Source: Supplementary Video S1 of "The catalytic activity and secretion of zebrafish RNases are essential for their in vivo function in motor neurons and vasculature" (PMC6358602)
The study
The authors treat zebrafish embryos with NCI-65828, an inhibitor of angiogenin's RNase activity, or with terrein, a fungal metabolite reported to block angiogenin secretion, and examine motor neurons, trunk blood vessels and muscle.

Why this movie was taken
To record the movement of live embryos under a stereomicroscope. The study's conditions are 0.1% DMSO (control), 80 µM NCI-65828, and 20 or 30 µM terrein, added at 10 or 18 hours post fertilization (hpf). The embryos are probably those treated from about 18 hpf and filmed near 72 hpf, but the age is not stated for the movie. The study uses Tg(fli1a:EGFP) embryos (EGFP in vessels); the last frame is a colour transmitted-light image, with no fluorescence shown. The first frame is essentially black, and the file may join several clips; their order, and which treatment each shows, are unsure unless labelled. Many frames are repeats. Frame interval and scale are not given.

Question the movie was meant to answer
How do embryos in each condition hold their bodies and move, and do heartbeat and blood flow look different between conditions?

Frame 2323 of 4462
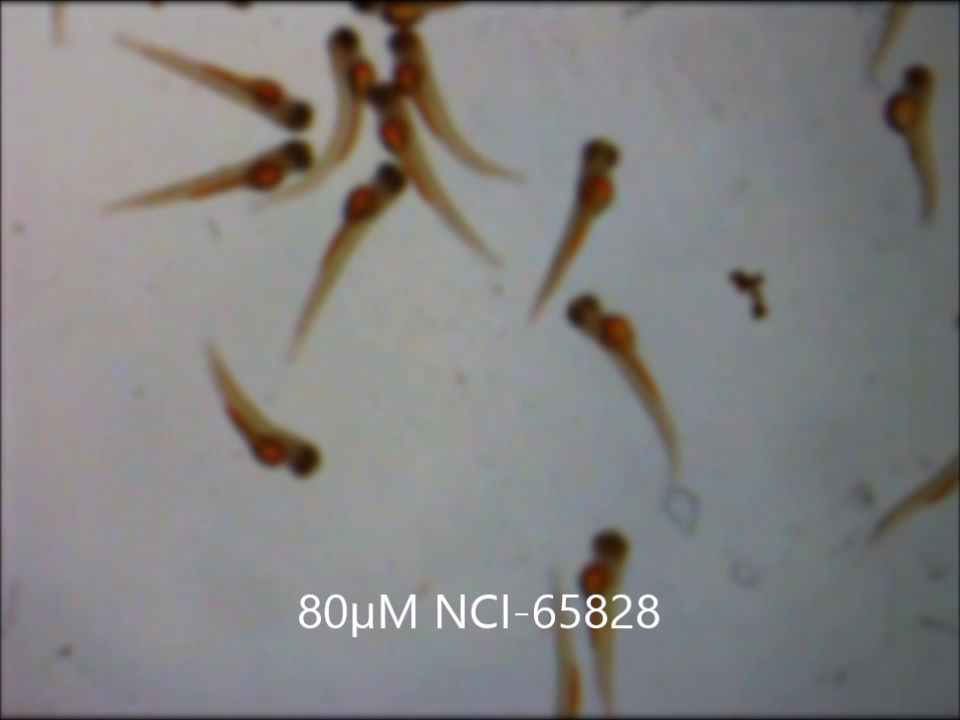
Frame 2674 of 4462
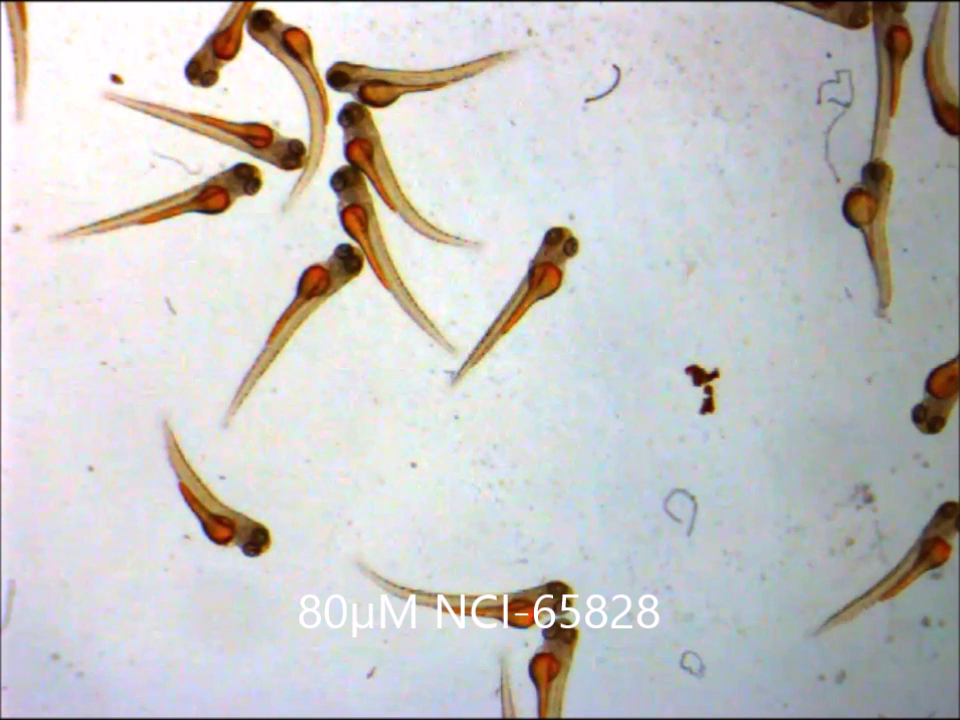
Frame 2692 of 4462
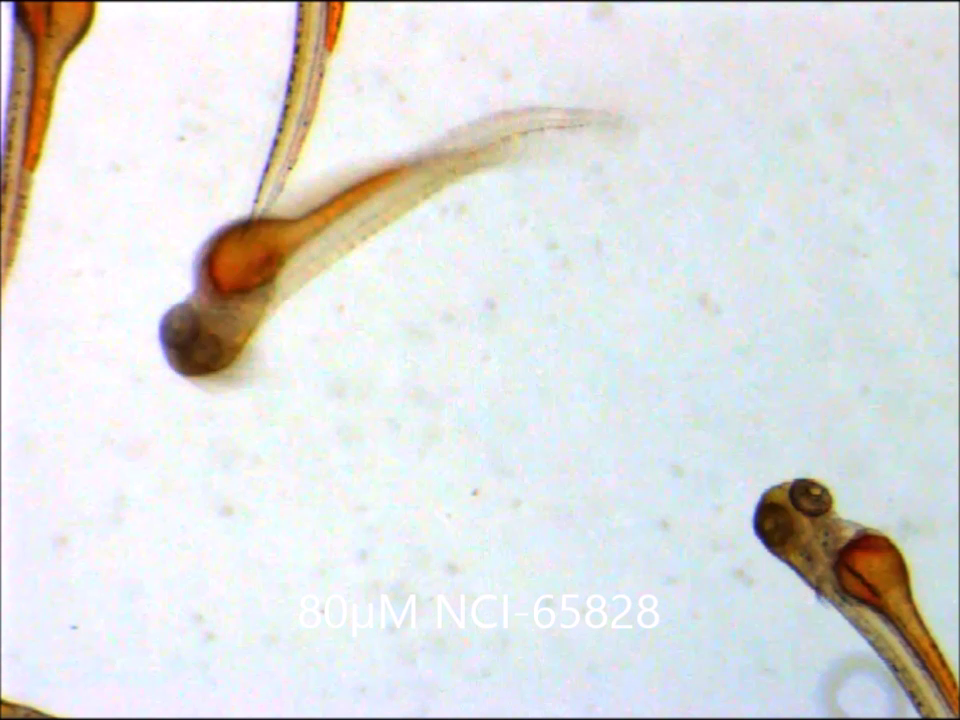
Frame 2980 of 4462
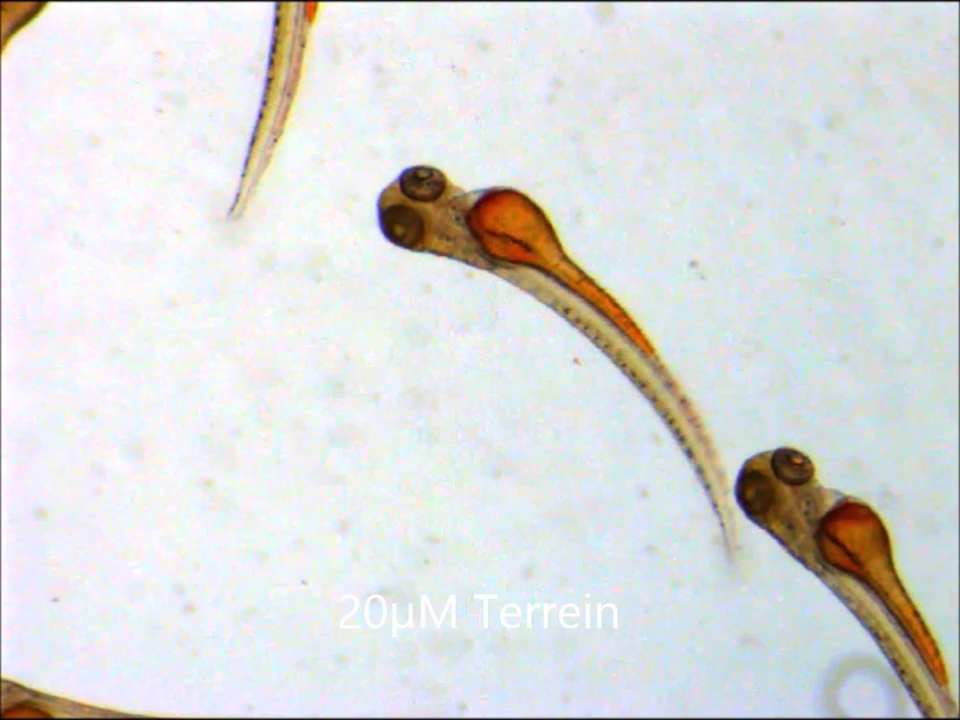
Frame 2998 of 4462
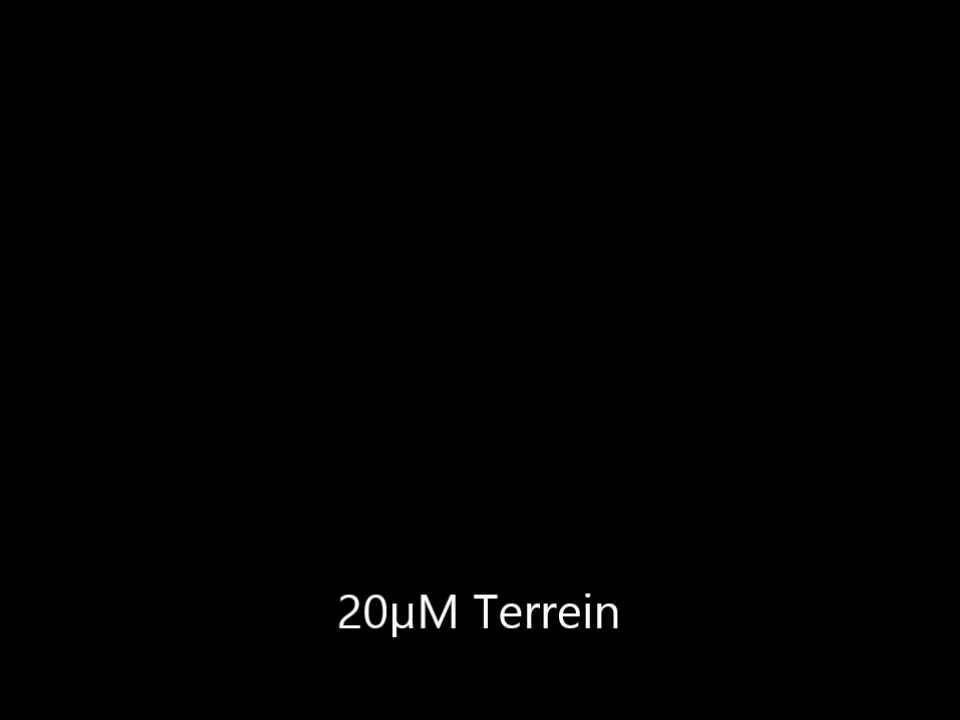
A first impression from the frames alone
Moving drug-treated larvae almost always turn toward their backs. The central NCI-65828 larva swings through about three quarters of a turn between 2692 and 2980. Its yolk stays on the outside of the loop, so each turn is toward the dorsal side. The notes record the same dorsal circling in 20 µM and 30 µM terrein, while the one clear control swimmer travelled away from its start. The direction is seen. That a fixed dorsal curve steers each thrust in larvae lying on their side is inference. Poor vestibular balance or uneven dorsal and ventral muscle drive would fit too. A turn bias shared by two drugs meant to act at different steps is not explained by a simple loss of motor output.

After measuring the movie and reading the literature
Arched drug-treated fish pinwheel toward their backs
In six tracks of moving drug-treated zebrafish larvae, every clear turn went toward the arched back, a pinwheel movement that the paper's own video legend already describes and puts down to the rigid arch.

The key test is missing: no bowed but undrugged larva swims in this movie, so the cause of the turning cannot be proved. The turning itself is real.

Larvae treated with NCI-65828 or terrein develop backs arched toward the dorsal side, and lie on their sides. I measured heading and trunk bend and checked the yolk side. In all three drug conditions, 37 of 37 clear turning steps (above 8° and up to 120°) went toward the back, in six tracks from perhaps four to six animals. One 30 µM terrein larva rotated a net 740° while its bend stayed near 69°. The NCI larva in the close-up rotated at least 240° with its yolk on the outer side. In the wide 20 µM clip, larvae on the other flank turned clockwise, again toward the back. The rule is therefore anatomical, not left or right.

Some measurements count against 'always'. At a looser 5° threshold, seven ventral steps appear among 33 in the wide clips, all small enough to be jitter. Five very large steps are ambiguous at this sampling. One sliding larva drifted 8-9° ventrally. Most larvae hardly move, and the operator chose the close-ups.

The single control swimmer was upright and bent its tail to both sides. It is not a fair comparison, because a side-lying larva shows its pitch plane to the camera.

My best explanation, at about 70%, is mechanical: a bow-shaped larva that cannot right itself loops toward its concave side when pushed forward. The two drugs share the posture, so they need not share a target. Balance loss could keep larvae on their sides but does not predict the direction. Uneven muscle drive remains open, since the arch measured tighter around turns: a median of 42° extra in one NCI track, 29° in 20 µM terrein, but only 7° in the best 30 µM track. The tail visibly tightens in a few frames, though blur and roll could mimic this.

The paper already reports the main point. Its video legend describes 'a distinctive pinwheel movement due to their rigid arched body', and the text gives dorsal curvature and failure to right with both drugs. Figures 4-6 show no movement. Elsewhere, manganese-treated larvae float on their sides, have curved spines and swim in circles. What remains is the measured direction, which follows from the authors' account, and a weak hint that the trunk is not wholly rigid.

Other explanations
1. Uneven dorsal/ventral axial muscle drive, about 30-35% as a main contributor. For: transient arch tightening at turns. Against: only 7° in the best-tracked, strongest pinwheeler; blur and roll not controlled. Can act together with the arch.
2. Poor vestibular balance, about 20% as a contributor. Could explain not righting, but does not by itself predict a dorsal direction. Untested; resting controls also lie on their sides.
3. Fixed left/right bias or dish swirl: excluded by both rotation senses with still neighbours.
4. Stage motion or splicing: translation cannot change heading, and neighbours keep their angles.
5. Selective filming of spinners: cannot be excluded, so no frequency is claimed.

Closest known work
PMC6358602 (source, opened): same animals, movement and proposed cause. Left over: the measured direction, and a hint that the trunk is not rigid.
PMC4213728 (nearest other paper, opened): manganese-treated larvae float on their sides, have curved spines and swim in circles; posture tied to neuromasts, circling to long motor bursts. Differs in agent and age; the passages read do not relate circling to the dorsal side.
PMC4539348 (opened): ca10a/ca10b morphants with curved bodies and abnormal swimming; no dorsal turning in the passages read.
PMC9836392 (opened): Urp1/Urp2 spine shape; no match for swimming.

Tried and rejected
A left/right artefact was rejected because both rotation senses occur. The first tally used hand-picked tracks; the unselected recount kept the result above 8° but showed 7 small ventral steps above 5°. Merged outlines (NCI close-up after 2921, 20 µM track 1, DMSO tracks 11, 14 and 15) are not used as turns. Steps above 120° are not used as evidence. Rewatching the 20 µM close-up at every kept frame did not settle the aliased step at 3641-3649, although the yolk stays on the outer side. The bowed-control test failed because no bowed control swam. Ten literature searches found no closer paper.

